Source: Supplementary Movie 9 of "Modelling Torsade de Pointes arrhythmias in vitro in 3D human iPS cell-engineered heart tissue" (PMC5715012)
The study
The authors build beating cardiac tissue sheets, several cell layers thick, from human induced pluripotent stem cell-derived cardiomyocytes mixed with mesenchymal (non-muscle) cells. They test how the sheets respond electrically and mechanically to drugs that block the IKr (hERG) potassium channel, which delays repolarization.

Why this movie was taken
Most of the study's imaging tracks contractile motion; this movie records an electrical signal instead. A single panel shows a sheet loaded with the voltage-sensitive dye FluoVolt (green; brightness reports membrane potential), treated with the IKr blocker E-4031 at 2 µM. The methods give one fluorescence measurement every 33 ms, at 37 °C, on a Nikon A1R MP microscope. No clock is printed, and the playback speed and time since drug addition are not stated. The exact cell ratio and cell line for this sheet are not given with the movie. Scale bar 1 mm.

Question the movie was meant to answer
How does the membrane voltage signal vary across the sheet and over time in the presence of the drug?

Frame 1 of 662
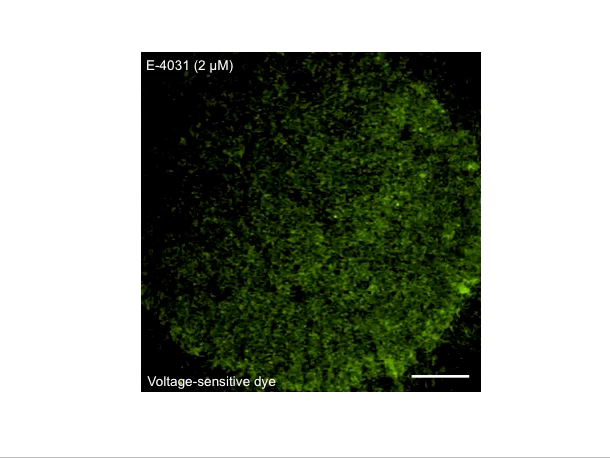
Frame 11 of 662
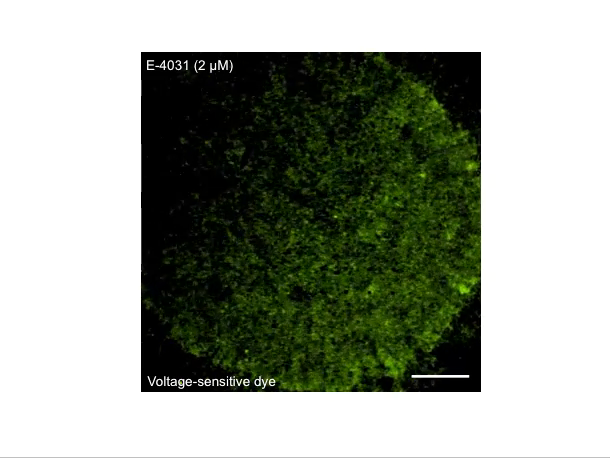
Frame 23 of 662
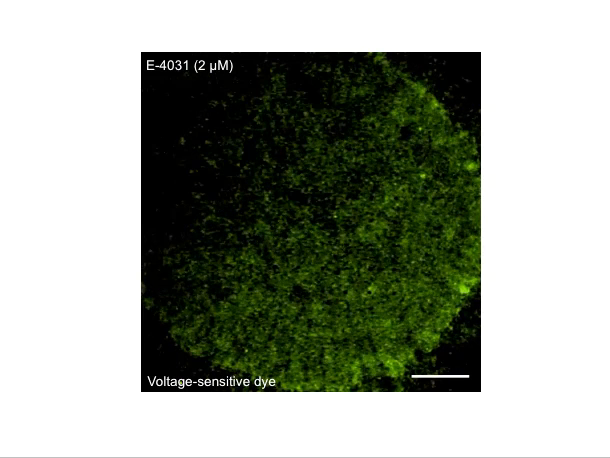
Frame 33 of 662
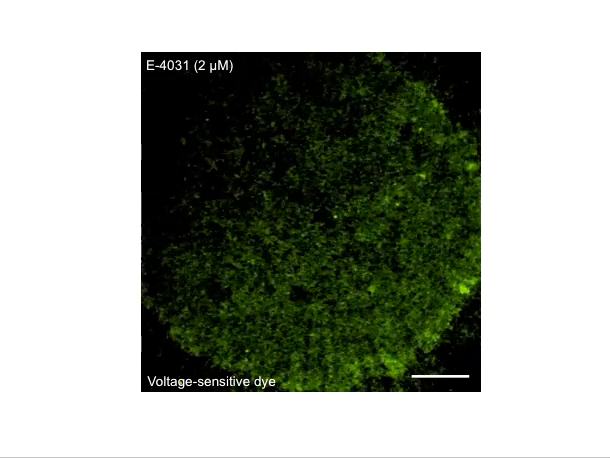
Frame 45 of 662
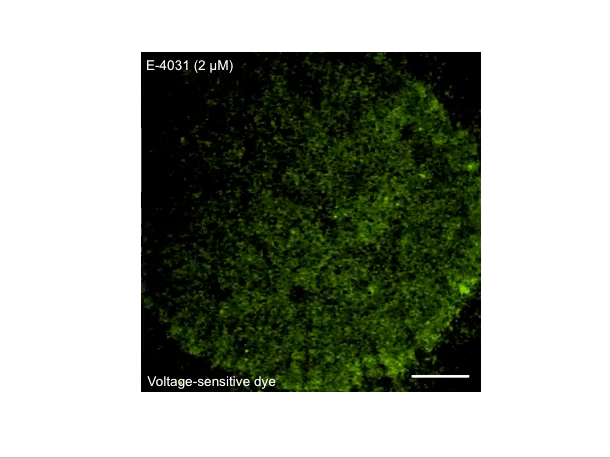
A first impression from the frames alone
One stable re-entrant wave sustains itself for about 15 turns in a disc only about 6 mm across under IKr block. Seen: the depolarized sector passes from centre and upper sheet to right flank, lower rim, lower left, left side and back to the centre. It keeps the same order and direction throughout, with no pause, break-up or second wave. Established: re-entry needs the circuit to outlast the refractory period, and IKr block should lengthen that period. Inference: slow conduction makes the wavelength short enough to fit, so the drug has not stopped the circuit here. It may have helped to start it through uneven repolarization, but the onset is not in the movie. A single fixed rotor looks more like a regular tachycardia than the shifting activity expected of torsades.

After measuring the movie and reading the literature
One stable spiral wave, already the paper's result
In the one drug-treated human heart-cell sheet filmed with a voltage dye, a single electrical wave circles clockwise about 15 times around an almost fixed point, which is what the authors themselves made the movie to show.

What started this wave cannot be tested: the movie has no onset, no pre-drug baseline, no washout and no pacing. What can be tested is whether one wave circulates, and it does.

In this one sheet a single electrical wave circles clockwise about a nearly fixed point. The brightness has one rhythm, and its phase map is a single spiral in the lower left. One phase singularity of constant sign is present in 331 of 331 frames, with its position varying by about 0.07 mm. Every site on two rings advances 14.95 turns with no backward step, and four of four rings show a full turn of phase in every frame. That rules out the reader's own refutation, focal beats curving round a block. Shuffled data give about 87 singularities per frame. In-plane motion does not explain the signal: shifts are at most 0.04 pixel, while an imposed half-pixel shift is recovered.

Some measurements are weaker. With loose temporal filtering the lone singularity is found in 323 of 331 frames at heavy smoothing but 242 at moderate smoothing, and fine smoothing gives noise pairs. Absence of small secondary waves is therefore not shown below about 0.3 mm. The disc is cropped, so its size is a lower bound.

In contraction movies after drug, rotation is sustained in two of three: Movie 4 (529 of 559 frames) and Movie 5 after onset (177 of 189, though 49 frames read as two turns). Movie 8 could not be tested by phase. Pre-drug Movie 3 lacks it (12 of 305 frames non-zero). No second voltage movie exists.

The reader's explanation is partly supported. Conduction is slow, about 3-4 mm/s near the core and 10 mm/s farther out, and excitation fills about two thirds of the cycle. That slow conduction lets the wave fit is a fair inference. A role for the drug, or pinning to the gap 0.44 mm away, is untested.

None of this is new. The caption calls the movie anchoring spiral wave re-entry, clockwise; Supplementary Figure 8 draws the rotation on this sheet and plots its delays; text and Figure 3 pair the stationary pattern with regular tachycardia and the wandering one with torsades. The nearest other paper opened, PMC5509676, describes stable rotors in human atrial sheets, also studied under an IKr blocker, with similar slowing at the core. Only the speed profile of this rotor is left, and such slowing is expected. Confirmed, already reported, low interest.

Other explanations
Rivals to re-entry. (a) Focal beats curving round a block: about 2%. Against: full winding without a jump in 331/331 frames, 14.95 turns with no reversal. (b) Filtering or smoothing artefact: about 1%. For: singularity count rises at fine smoothing. Against: wide-band result at 12 px, shuffled control, authors' own ROI traces with the same delays.
Separate question, signal source: in-plane motion instead of voltage, about 2%. Against: shift at most 0.04 px with a working positive control. Not excluded: out-of-plane motion, and a fixed scan or compression pattern pulling the estimate to zero.
Separate question, core type: anchored by the gap or other local structure rather than purely functional, about 25%. For: gap only about 0.44 mm away, core stable. Against: core is not on the gap; authors excluded sheets with holes. Undecided.

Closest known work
PMC5715012 (source, opened): same movie and same conclusion; only numbers are added here. Nearest other, PMC5509676 (passages opened): stable rotors in human ES-cell atrial sheets of about 1 cm, studied under the IKr blocker dofetilide with AP prolongation, altered cycle length and no CV change; slow at the core (0.96 vs 4.2 cm/s). Differs: atrial, induced by pacing, drug added after induction. PMC13710728 (passages opened): E-4031 plus low K/Mg in human engineered tissue gave short rotors (median 0.4 s); longer anchored ones after cryoinjury. PMC8262308 (passages opened): lengthening APD prevented spiral waves in short-QT hiPSC sheets. PMC10850789 (passages opened): travelling waves at 3-4 Hz in hiPSC tissue. Left as new: nothing qualitative, only the speed profile of this one rotor.

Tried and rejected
First registration test gave exact zeros and was discarded; a second script failed on a software argument (ring turns only usable); it was replaced by a gradient method with a positive control. Whole-length phase analysis of Movie 5 (449/489 at -1) locked on the slow burst rhythm and is not used; windowed analysis replaces it, with mixed pre-onset values. Movie 8 could not be phase-tested (18 distinct pictures). Smoothing of 5 px gave noise pairs. Automatic scale-bar detection failed in Movies 3 and 4.

